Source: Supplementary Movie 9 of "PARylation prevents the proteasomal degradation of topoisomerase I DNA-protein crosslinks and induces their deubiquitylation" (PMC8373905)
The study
The authors track single molecules of topoisomerase I (TOP1), an enzyme that cuts and rejoins DNA, in live human osteosarcoma U2OS cells. They test how drugs that trap TOP1 on DNA, or block the proteasome or PARG (the enzyme that removes poly(ADP-ribose)), affect TOP1.

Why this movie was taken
It is the solvent (DMSO) condition of a time course; companion movies show camptothecin (CPT), alone or with a PARG or proteasome inhibitor. Cells were transfected with TOP1-HaloTag and labelled with Janelia Fluor 549, so orange (display colour) spots report labelled TOP1. Four panels side by side are labelled 0, 1, 15 and 90 min, taken to be time in DMSO. They play together; the clock at lower left runs from 0.00 to 9.98 sec over 500 frames (about 0.02 s per frame). Whether all panels show the same cell is not stated. The bright patch at lower right of each panel is not identified. Imaging is wide-field with inclined laser illumination. No scale bar in the movie.

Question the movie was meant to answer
How do the number and movement of TOP1 spots compare between the time points in cells given solvent only?

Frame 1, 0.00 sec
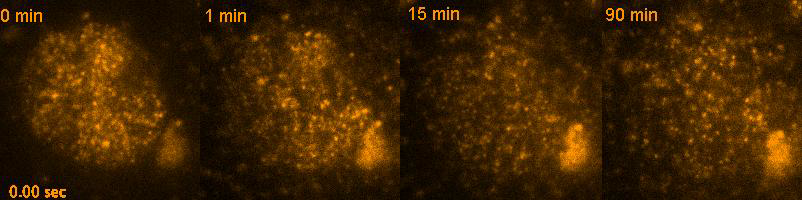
TOP1 relieves the torsional stress that transcription and replication build up in DNA. It nicks one strand, stays covalently attached through a tyrosine while the helix rotates, then reseals the strand and leaves. This cleavage complex is normally brief, so an undisturbed nucleus should hold a changing mix of freely diffusing, transiently DNA-associated and catalytically engaged enzyme. Camptothecin blocks resealing and traps TOP1 on DNA, and trapped enzyme can be removed by the proteasome. DMSO alone should do neither, so this series tests how much the TOP1 signal changes without drug.

At the start of the recordings, labelled TOP1 forms roughly 100 detectable puncta in each nucleus, so its number differs little from 0 to 90 min. At 0 min the puncta sit on a stronger diffuse haze, probably fast-moving and out-of-focus molecules. That nuclear haze is weaker in the later recordings, while signal around the nucleus is stronger and blurs its border. The nuclear outline and adjacent bright patch recur, so one cell was probably revisited. The patch is nearly twice as bright in the later recordings as at 0 min, so its label was not simply used up by earlier imaging, provided display scaling is equal. One frame cannot separate bound from mobile enzyme; spot persistence will help.

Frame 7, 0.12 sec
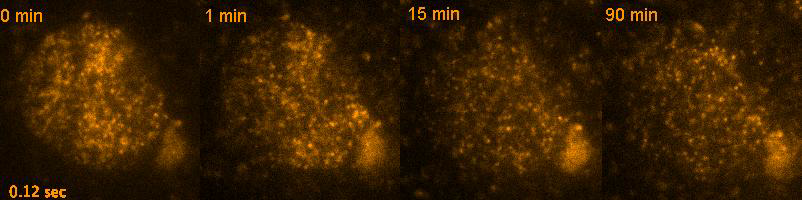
Over this tenth of a second, labelled TOP1 behaves as a mixed population in all four recordings. Many puncta appear, shift or vanish from one 20 ms exposure to the next, as expected if molecules diffuse through the nucleoplasm, touch DNA briefly or leave the focal plane. Others hold their place: at 90 min, a small cluster at the nuclear edge beside the bright patch lasts through the interval, though dimmer at its end. Such molecules are probably held on chromatin, but persistence cannot separate ordinary DNA binding from a covalent cleavage complex, and crowding makes individual spots hard to follow at 0 min.

The later nuclei now stand out more clearly because signal outside them fades, while the bright patch also dims. This loss is too quick for protein degradation and probably reflects bleaching as illumination begins. The blurred nuclear borders noted earlier therefore owed much to extranuclear fluorescence; nuclear TOP1 remains at 90 min.

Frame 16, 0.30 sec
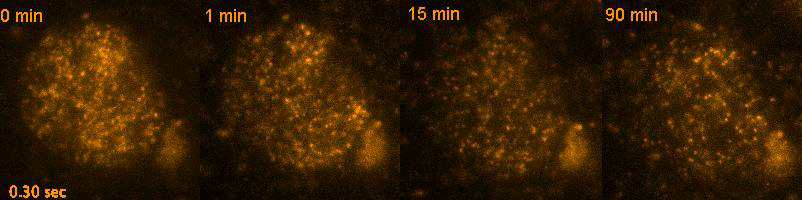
Individual TOP1 molecules are showing different residence times on what is probably chromatin. In the 15 min nucleus, one spot inward from the bright patch holds its position throughout this 0.18 s. Freely diffusing nuclear protein would probably travel about a micrometre in that time and blur within single exposures, so this TOP1 is likely tethered to DNA. A neighbouring spot at the nuclear edge holds for only the first few exposures and is gone by 0.20 s. Other puncta appear nearby by 0.24 s and last until 0.30 s. Such turnover fits TOP1 binding and releasing DNA without a trapping drug, but dye blinking, bleaching or movement out of focus could look the same.

The diffuse signal at 15 min keeps fading, as does the patch, consistent with continued bleaching. TOP1 stays more crowded at 0 and 1 min, while the 90 min nucleus keeps many distinct puncta, so there is no sign of wholesale TOP1 loss in solvent.

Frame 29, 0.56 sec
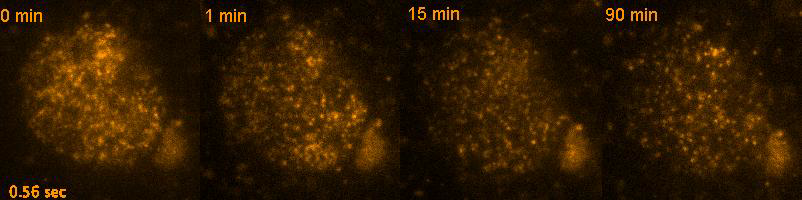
TOP1 in the 90 min nucleus keeps rearranging within one crowded region while part of it stays put. In the upper nucleus, an arc of puncta present at 0.30 s breaks up by 0.38 s, and by 0.44 s a compact bright spot stands out there and stays until 0.56 s. That spot's site is already occupied before it brightens, and a punctum below it has held its place since the recording began. Molecules probably visit and briefly bind a local TOP1-rich site that also holds some for longer, although blinking or overlapping molecules could produce the same sequence.

The 0 and 1 min nuclei also have a denser zone in a similar place, which supports one cell being revisited. TOP1 is known to concentrate in nucleoli, so the zone may be nucleolar, but no marker confirms that.

A faint spot apparently outside the 90 min nucleus also stays put throughout. It may be dye or protein stuck to the coverslip, so immobility alone does not prove DNA binding. Solvent still produces no obvious accumulation of immobile TOP1.

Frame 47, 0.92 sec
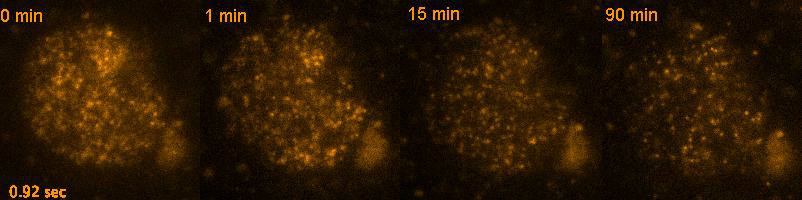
TOP1 appears to maintain a stable local enrichment while the molecules within it keep changing. In the 0 min nucleus, the dense upper zone stays in place throughout this 0.36 s at about 1.4 times the nuclear average, but its internal bright points rearrange every few exposures. A similar zone remains recognisable at 1 min. This fits a compartment that retains TOP1 through many brief, weak contacts rather than a few fixed molecules. In other work on untreated human cells, photobleaching found about 98 to 99% of TOP1 mobile (PMC13221645). If the zone is nucleolar, transcription of ribosomal DNA there would create torsion for TOP1 to relieve. That identity is still a guess, and overlapping emitters could mimic some of the rearrangement.

At 90 min, the compact bright spot in the upper nucleus dims after about 0.6 s, but its site still holds two adjacent puncta at 0.92 s. A few molecules are probably retained or repeatedly recaptured there, which does not by itself imply trapping. The stationary spot outside this nucleus persists, strengthening the case for stuck dye or protein.

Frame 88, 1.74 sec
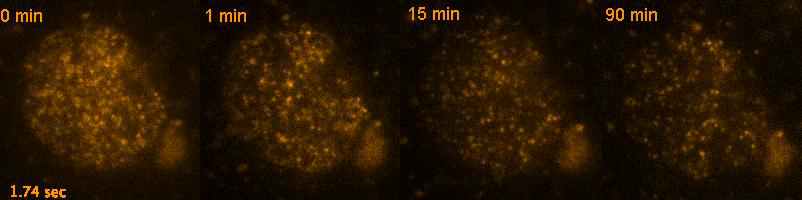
TOP1 also concentrates at a second site, on the edge of the 1 min nucleus beside the bright patch, and its density there rises and falls without disappearing. A modest group of puncta there at 0.92 s becomes a compact bright cluster by 1.06 s and spreads into adjacent spots by 1.20 s, reaching about 1.8 times the nuclear average. It has weakened by 1.46 s, to about 1.3 times, and has partly recovered, with a looser layout, by 1.74 s. Because its shape changes as well as its brightness, several molecules are probably arriving and leaving at slightly different positions. A stretch of chromatin under transcriptional torsion could hold TOP1 this way, but chance overlap, blinking or movement through the focal plane could too.

The upper enrichment persists at 1 min. At 0 min it stays recognisable to 1.60 s but blends partly into the surrounding nucleus at 1.74 s, too briefly to call lost. The 15 and 90 min nuclei keep exchanging sparser puncta, so no recording shows TOP1 progressively accumulating at fixed sites in solvent.

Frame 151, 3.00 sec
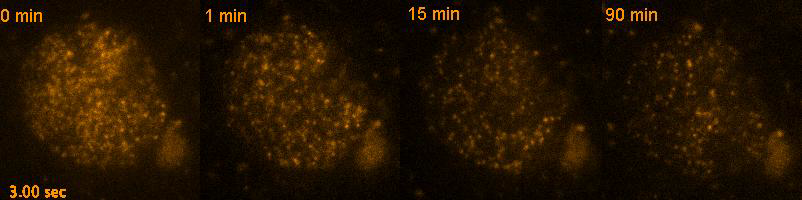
Two TOP1 molecules probably settle in the 1 min nucleus while the edge site beside the bright patch fills again. Just inside that site, one spot appears abruptly at about 2.30 s and a second, slightly outward of it, at about 2.68 s; both are still in place at 3.00 s. Such steps, followed by a fixed position, are what a single molecule landing on chromatin would look like, although a dye leaving a dark state could also switch on abruptly.

At the edge itself, TOP1 regains a compact cluster by 2.16 s, loosens by 2.36 s, peaks near 2.7 s at about twice the nuclear average and has fallen back by 3.00 s with its spots rearranged. Chromatin offering many short-lived contacts would recapture molecules this way.

The upper zone at 0 min stands out again from 1.96 s. A bright spot in the middle of the 1 min nucleus is gone by 1.96 s, and a local group forms in the lower centre of the 90 min nucleus at 2.80 to 3.00 s, so exchange continues. The stationary spot outside the 90 min nucleus vanishes abruptly at about 1.8 s, as one bleaching dye would.

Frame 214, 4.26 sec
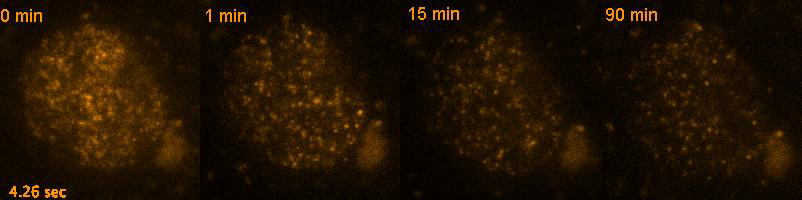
A small subset of TOP1 stays bound for over a second while its neighbours exchange. In the 1 min nucleus, the two spots just inside the edge site beside the bright patch hold their positions from 3.00 to 4.26 s; since they appeared they have lasted nearly 2 s and about 1.6 s. A spot near the top of that nucleus has stayed for longer still, and others have held since the start of the 15 and 90 min recordings. Elsewhere in the 1 min nucleus, bright points at 3.84 s and 4.04 s are each gone about 0.2 s later. The steady spots may be TOP1 engaged on DNA, but rapid rebinding or label stuck to the coverslip would look similar, and their duration does not prove a covalent complex.

The dense crowd at the edge itself thins, from about twice the nuclear average before 3 s to about 1.2 times by 4.26 s, so these retained molecules are not what made that site bright. The upper zone at 0 min persists. The lower-edge arc at 15 min and the lower-centre group at 90 min disperse, so TOP1 still does not visibly accumulate in solvent.

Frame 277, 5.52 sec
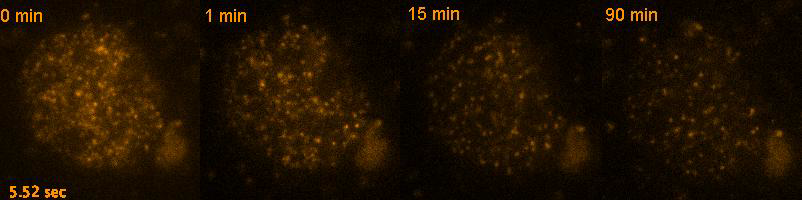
TOP1 keeps the two behaviours already seen, a few longer-lived contacts amid rapid exchange. In the 1 min nucleus, the pair of spots just inside the edge site beside the bright patch holds from 4.26 to 5.52 s, the inner one now over 3 s old, while those around them come and go. They are probably TOP1 retained on chromatin, although repeated rebinding or stuck label remains possible. The long-lived spot near the top of the same nucleus ends abruptly at about 5.24 s, by release or by bleaching of its dye. At 90 min, a spot in the lower nucleus stands out at 5.10 and 5.32 s and lasts about a second before weakening. By contrast, a bright point in the upper 15 min nucleus at 4.68 s is gone by 4.88 s.

In the crowded centre of the 0 min nucleus, the cluster breaks up after 4.26 s. A compact one forms near the same place by 5.10 s and loosens by 5.52 s, suggesting local recapture, though chance overlap is likely at this density.

The 15 and 90 min puncta look somewhat dimmer, most simply from bleaching. TOP1 still shows no progressive immobilisation in solvent.

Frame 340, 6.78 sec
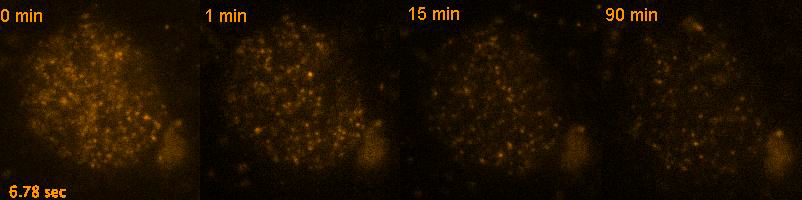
TOP1 continues to exchange at sites that stay enriched, while single long contacts end abruptly. In the 1 min nucleus, the inner spot of the pair near the bright patch disappears within a few exposures at about 5.96 s, after some 3.7 s in one place, while its outward neighbour is still there at 6.78 s. One molecule letting go of chromatin, or one dye bleaching, would both look like this, and the loss argues against a permanently shining object there. Above the centre of the same nucleus, another spot holds one position throughout, brightening briefly near 6.36 and 6.78 s. TOP1 is probably retained there, with a second molecule passing over it or binding beside it.

In the 0 min nucleus, the upper zone produces a compact bright cluster at 6.16 s, which weakens by 6.36 s and gives way to a broader group at 6.56 s. Several molecules probably met there briefly without being held, although overlap is likely at this density. The edge site at 1 min is now close to the nuclear average.

The 90 min puncta are dimmer than at 5.52 s, most simply from bleaching. Solvent still produces no build-up of immobile TOP1.

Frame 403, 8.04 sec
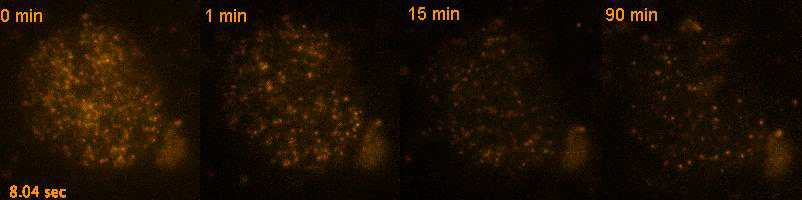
TOP1 gathers again near the centre of the 0 min nucleus, where the signal stays above the nuclear average throughout. Modest signal at 7.00 to 7.40 s becomes an elongated group by 7.62 s, a compact bright cluster by 7.84 s and a looser patch by 8.04 s. Several molecules probably meet weak or short-lived binding sites there and then disperse, although chance overlap in such a crowded nucleus remains plausible. The upper zone also persists while its bright points rearrange, as expected if exchange sustains it.

In the 1 min nucleus, the spot above the centre is still in place at 7.00 s and through 8.04 s, now about 4 s after it appeared, so this contact outlasts most of those around it. The outer spot of the earlier pair also persists beside the edge site, where a short arc of puncta forms at 7.84 s and separates into discrete spots by 8.04 s. At 90 min, a spot that had held its place since the recording began vanishes abruptly at about 7.8 s, by release or bleaching.

The 15 min signal is fainter, most simply from bleaching. The 90 min nucleus still shows distinct puncta, and solvent produces no lasting build-up.

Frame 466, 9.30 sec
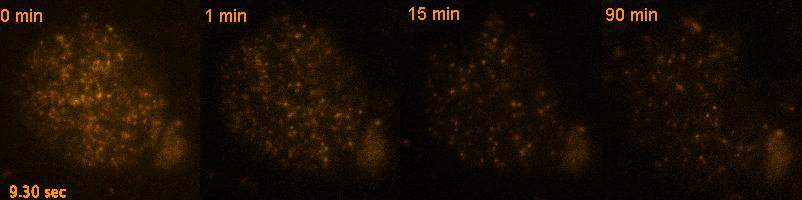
TOP1 in the centre of the 0 min nucleus keeps gathering and dispersing, but the bright points form in different places, so this is probably a neighbourhood of weak contacts rather than one binding site. The patch there at 8.04 s gives way to two adjacent clusters by 8.24 s and a compact one at 8.46 s. It has loosened by 8.68 s, and separate bright points stand out at shifted positions by 9.30 s. These shifts also leave chance overlap of crowded molecules plausible.

The longer contacts turn over too. In the 1 min nucleus, the outer spot of the earlier pair ends abruptly at about 8.74 s after some 6 s, and the spot above the centre fades by about 9 s. In the 90 min nucleus, a spot near the centre brightens at about 8.0 s and a neighbour appears abruptly at about 8.5 s; both are still held at 9.30 s.

Around them exchange stays fast. TOP1 at 1 min enriches briefly from the lower centre toward the bright patch at 8.46 s and is scattered by 8.88 s, and the row along the lower edge of the 90 min nucleus is gone by 8.24 s. Puncta persist in all four nuclei, and solvent still causes no lasting immobilisation.

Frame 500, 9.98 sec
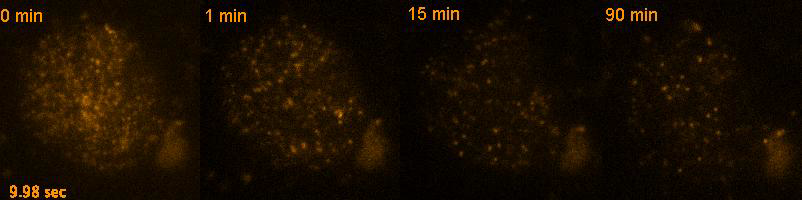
TOP1 ends the recording as it began, exchanging quickly within enriched neighbourhoods. In the centre of the 0 min nucleus, a compact cluster at 9.52 s gives way to shifted bright points by 9.64 s. A broken ring of clusters around a dimmer middle stands out at 9.86 s, then loosens and dims by 9.98 s. Molecules may be meeting weak sites around a small nuclear compartment, but the ring is too brief to separate from chance overlap. In the 1 min nucleus a compact cluster forms by 9.90 s, inward of the edge site, which is itself no longer enriched. The two newer contacts in the 90 min nucleus still hold.

Across the series, brief and longer-lived contacts occur at every time point, so solvent causes no visible shift towards immobile TOP1. The sparser end at 15 and 90 min develops within those recordings. Each began with about as many puncta as 0 min, but only about a quarter to a third remain, against some 60% at 0 min. Bleaching or loss of focus explains this more simply than TOP1 degradation. The signal rose again between recordings, by unbleached molecules moving in, dyes leaving dark states or new labelling.

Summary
TOP1 relieves torsional stress by nicking one DNA strand, letting the helix rotate and resealing it, so an undisturbed nucleus should contain diffusing, briefly bound and catalytically engaged enzyme. All four recordings show mixed behaviour consistent with this. Most puncta appear and vanish within a few 20 ms exposures; about 3 to 5% of those followed last half a second or more. Some hold for seconds and then end abruptly, probably TOP1 on chromatin: at 1 min, two spots appear at 2.30 and 2.68 s and end at 5.96 and 8.74 s, and at 90 min one holds from the start to 7.8 s. At 0 min, an upper enriched zone stays about 1.3 times the nuclear average while its bright points rearrange. At 1 min, an edge site beside the bright patch fluctuates between about 1.3 and 2 times the average until 3 s, then declines to the average by 5.5 s. Signal dims during the recordings, most simply through bleaching, and no fixed population builds up.

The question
The movie answers this partly. Number: all four recordings start with about 100 puncta per frame. They end with about 60% of these at 0 min, half at 1 min and a quarter to a third at 15 and 90 min, so the sparser late views mainly reflect faster loss within those recordings. Bleaching, focus and display scaling could explain it; TOP1 loss over 90 min is not shown. Movement: the pattern of puncta is replaced equally fast at every time point, with a correlation of 0.22 to 0.30 after 0.4 s. In the CPT companion movie the same measure rises from about 0.3 at 0 min to 0.64 at 1 min, so immobilisation would have been detected. This agrees with photobleaching in other cells, where TOP1 was about 98 to 99% mobile without drug and CPT immobilised 25 to 30% (PMC13221645). Crowding and single cells still limit bound fractions and diffusion rates.

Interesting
The upper TOP1-rich zone, clearest at 0 and 1 min, may be nucleolar, where ribosomal DNA transcription creates torsion. Confidence is moderate for enrichment, low for identity. A fibrillarin or nucleophosmin marker, plus RNA polymerase I inhibition, would test it.

A few contacts last 3 to 8 s without any trapping drug. Spots lasting over a second are common inside the nucleus and nearly absent outside it, so stuck label cannot explain most of them. They may be tight non-covalent binding, rapid rebinding, or cleavage complexes held up at damaged DNA. Confidence is moderate for retention, low for cause. Sparser labelling and catalytically inactive TOP1 (Y723F) would separate these.

The extranuclear patch fades to about a third or less within each later recording, yet starts the next one bright, and the nuclear puncta also come back. If this is one cell, fluorescence recovers by dark-state recovery, fresh supply or new labelling, so permanent bleaching alone cannot explain the signal's history. The patch could be accumulated dye, protein or autofluorescent lysosomes. Confidence is moderate for recovery, provided display scaling is equal, and low for identity. Unlabelled cells, dye-only controls, a lysosome marker and varied dark intervals would test this.

